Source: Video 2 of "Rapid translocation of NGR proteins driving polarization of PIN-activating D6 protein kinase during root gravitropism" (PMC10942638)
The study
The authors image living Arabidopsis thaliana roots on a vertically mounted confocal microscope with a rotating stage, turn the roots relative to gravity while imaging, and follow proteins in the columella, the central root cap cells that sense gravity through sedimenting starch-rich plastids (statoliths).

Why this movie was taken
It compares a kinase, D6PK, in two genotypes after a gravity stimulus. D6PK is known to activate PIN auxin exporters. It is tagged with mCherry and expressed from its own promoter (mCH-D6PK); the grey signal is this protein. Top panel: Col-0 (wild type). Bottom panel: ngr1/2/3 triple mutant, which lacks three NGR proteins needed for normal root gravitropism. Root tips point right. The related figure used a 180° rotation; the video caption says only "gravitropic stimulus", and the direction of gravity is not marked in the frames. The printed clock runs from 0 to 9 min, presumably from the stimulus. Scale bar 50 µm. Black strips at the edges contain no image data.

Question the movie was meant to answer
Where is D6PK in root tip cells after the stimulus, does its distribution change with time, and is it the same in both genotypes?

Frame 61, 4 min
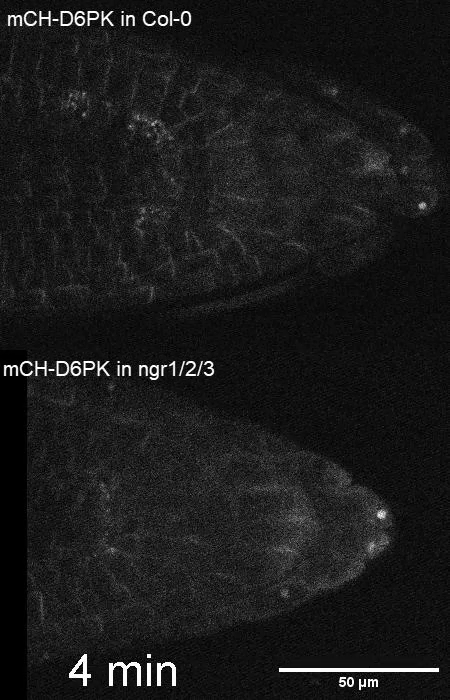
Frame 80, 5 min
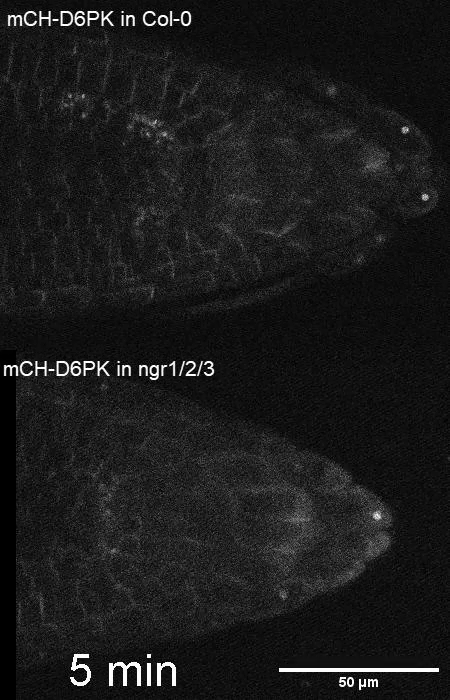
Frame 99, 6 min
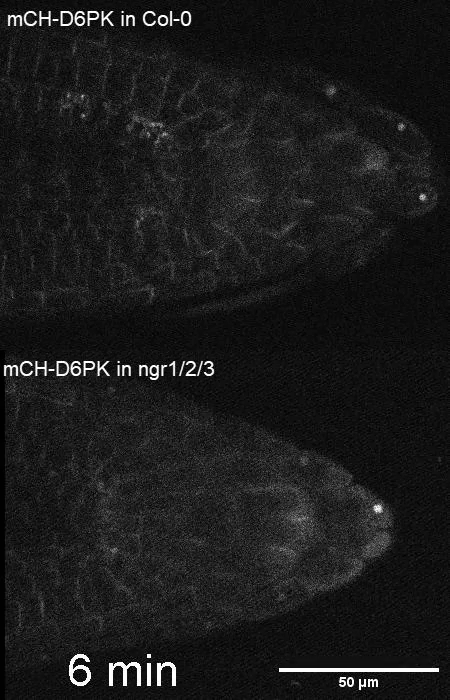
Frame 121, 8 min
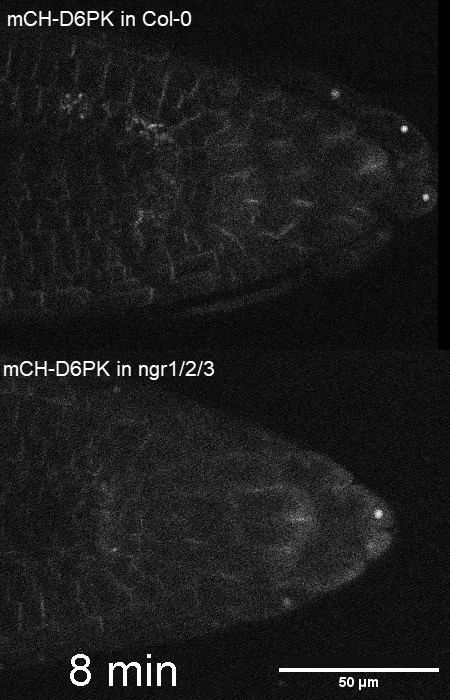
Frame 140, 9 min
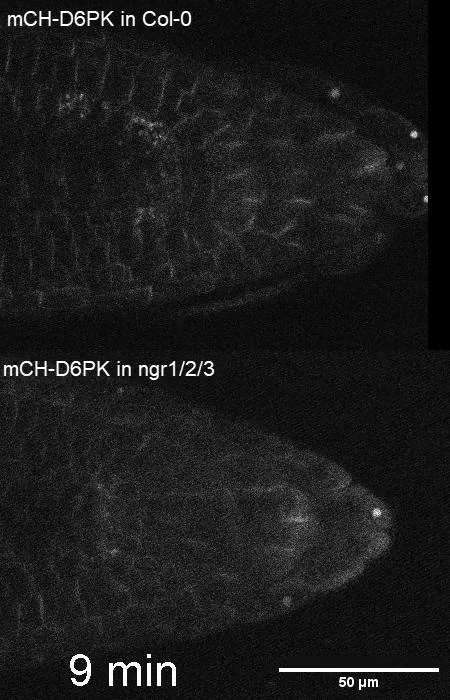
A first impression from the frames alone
Repolarisation is staggered between tiers, with the second tier about 3 min ahead of the youngest. Seen: the second tier gains a new oblique boundary from about 4 to 5 min; the tier nearest the stem cells gains a similar one only from about 7 min. The root sees one stimulus, so timing is set within each cell or passed between cells. Established: laser ablation in other work ranks the central columella tiers as the strongest contributors to root gravitropism. Inference: different statolith size, settling distance or NGR loading may set the delay, or the second tier may signal to the first.

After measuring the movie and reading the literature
Younger root-cap cells sometimes, not always, repolarise later
After a root is flipped, one gravity-sensing cell in the youngest layer gained the kinase D6PK about three minutes after its older neighbour, but over all pairs I could time the older layer led in only 3 of 6 and tied in the other 3, so a fixed layer-by-layer order is not shown.

What could not be tested comes first. Statoliths are not imaged in these D6PK movies, so no delay can be tied to statolith arrival, and no cell was ablated, so signalling between tiers is untested. There is one root per construct. The test that could be run, whether tier 2 leads, came out mixed: 3 of 6 pairs yes, 3 of 6 tied, none reversed.

When an Arabidopsis root held horizontally is flipped, the kinase D6PK leaves the old lower side of columella cells and gathers at the new one. The first reader saw one flank cell of the second tier gain a D6PK boundary about 3 min before its neighbour in the youngest tier, and generalised this to the tiers.

The flank pair is real. With 15 s images and local registration, half-rise is 4.25 min in tier 2 and 7.5 min in tier 1, with separate bootstrap intervals, and a threshold test without a fit agrees. Most old neighbouring walls keep their width, so a gross focus change is unlikely, though the late cell brightens inside by 19% and one wall beside it changes irregularly. The ngr1/2/3 root shows no comparable new boundary (one root).

One file up in the same root, the tiers rise at 6.1 and 5.9 min, effectively together. In the authors' YFP-D6PK series, sampled about every 0.9 min, both scoreable pairs of flip 1 tie, while both pairs of flip 2 have tier 2 ahead by about 3.6 min, one of them weakly. That second flip goes against a simple 'no tier effect' reading. On the other side, tier-2 cells alone differ by minutes within one flip, and tier 3 changes rank between flips.

So a strict rule is contradicted, a partial tier-1 delay remains possible (about 25%), and variation between cells is the better reading (about 60%). The two flank walls differ in orientation, about 69 against 36 degrees from the root axis, which may matter; that is inference.

The source paper shows the flank lag in the colours of Figure 4C (tier 2 magenta, tier 1 red) and a tie in 4A, but pools cells in 4D and makes no tier comparison in the text found. The nearest other paper opened, PMC12646229, compares tiers for PIN proteins and statoliths but not D6PK timing in the passages read. What is left as new is a small set of times, not a rule.

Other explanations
1. A partial, not fixed, delay of tier 1 behind tier 2: about 25%. For: 3 of 6 pairs, none reversed. Against: 3 of 6 tied; one of the three lags is weak. A strict rule with tier 2 always about 3 min ahead: under 5%, contradicted by the 3 tied pairs.
2. Focus or tilt revealing the tier-1 flank wall late: about 12% for that pair. For: the interior of that cell brightens by 19% and D1 beside it narrows irregularly; wall files move about 3 px relative to each other. Against: the other old walls keep their width, and old-wall patterns stay correlated at 0.88 or more.
3. A signal passed from tier 2 to tier 1: under 5%. Order alone cannot show it and ties speak against it; untested (no ablation).
4. Noise or tracking error: under 3%. Against: separate bootstrap intervals and the threshold test agree.
Percentages for 2 and 4 concern the flank pair only and are not additive with the others.

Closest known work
Nearest opened: PMC10942638 (source). Same root and event, lag visible in 4C colours. Left as new: the measured times and the count of 3 of 6 pairs with tier 2 ahead.
PMC12646229 (opened, passages): tiers differ in PIN3/PIN7/PIN4, statolith sedimentation quantified across tiers, and cites ablation in which tiers I and II had the greatest effect. Same: tiers may differ. Differs: no D6PK timing per tier in the passages read.
PMC5049384 (opened, passages): actin and viscosity affect amyloplast movement in central columella cells. Differs: no D6PK, no tier lag found.
PMC6941992 (not opened, abstract): LZY recruits RLD to the membrane; same pathway, no tier timing in the abstract.
PMC10881395 (not opened, abstract): D6PK moves rapidly to and from the membrane; not gravity timing in the abstract.

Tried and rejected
Whole-panel registration alone was too coarse (files move about 3 px relative to each other), so a flank-local step was added. One script failed on an option missing from the installed version. The first Video 3 fit stopped at a region with no gain; finished in a check and repeated with one measure for both tiers in a check. My first report called flip 2 neutral because tier 3 was late too; paired scoring shows both flip-2 pairs favour tier 2, so I raised the tier-tendency rival. Statolith arrival could not be measured.

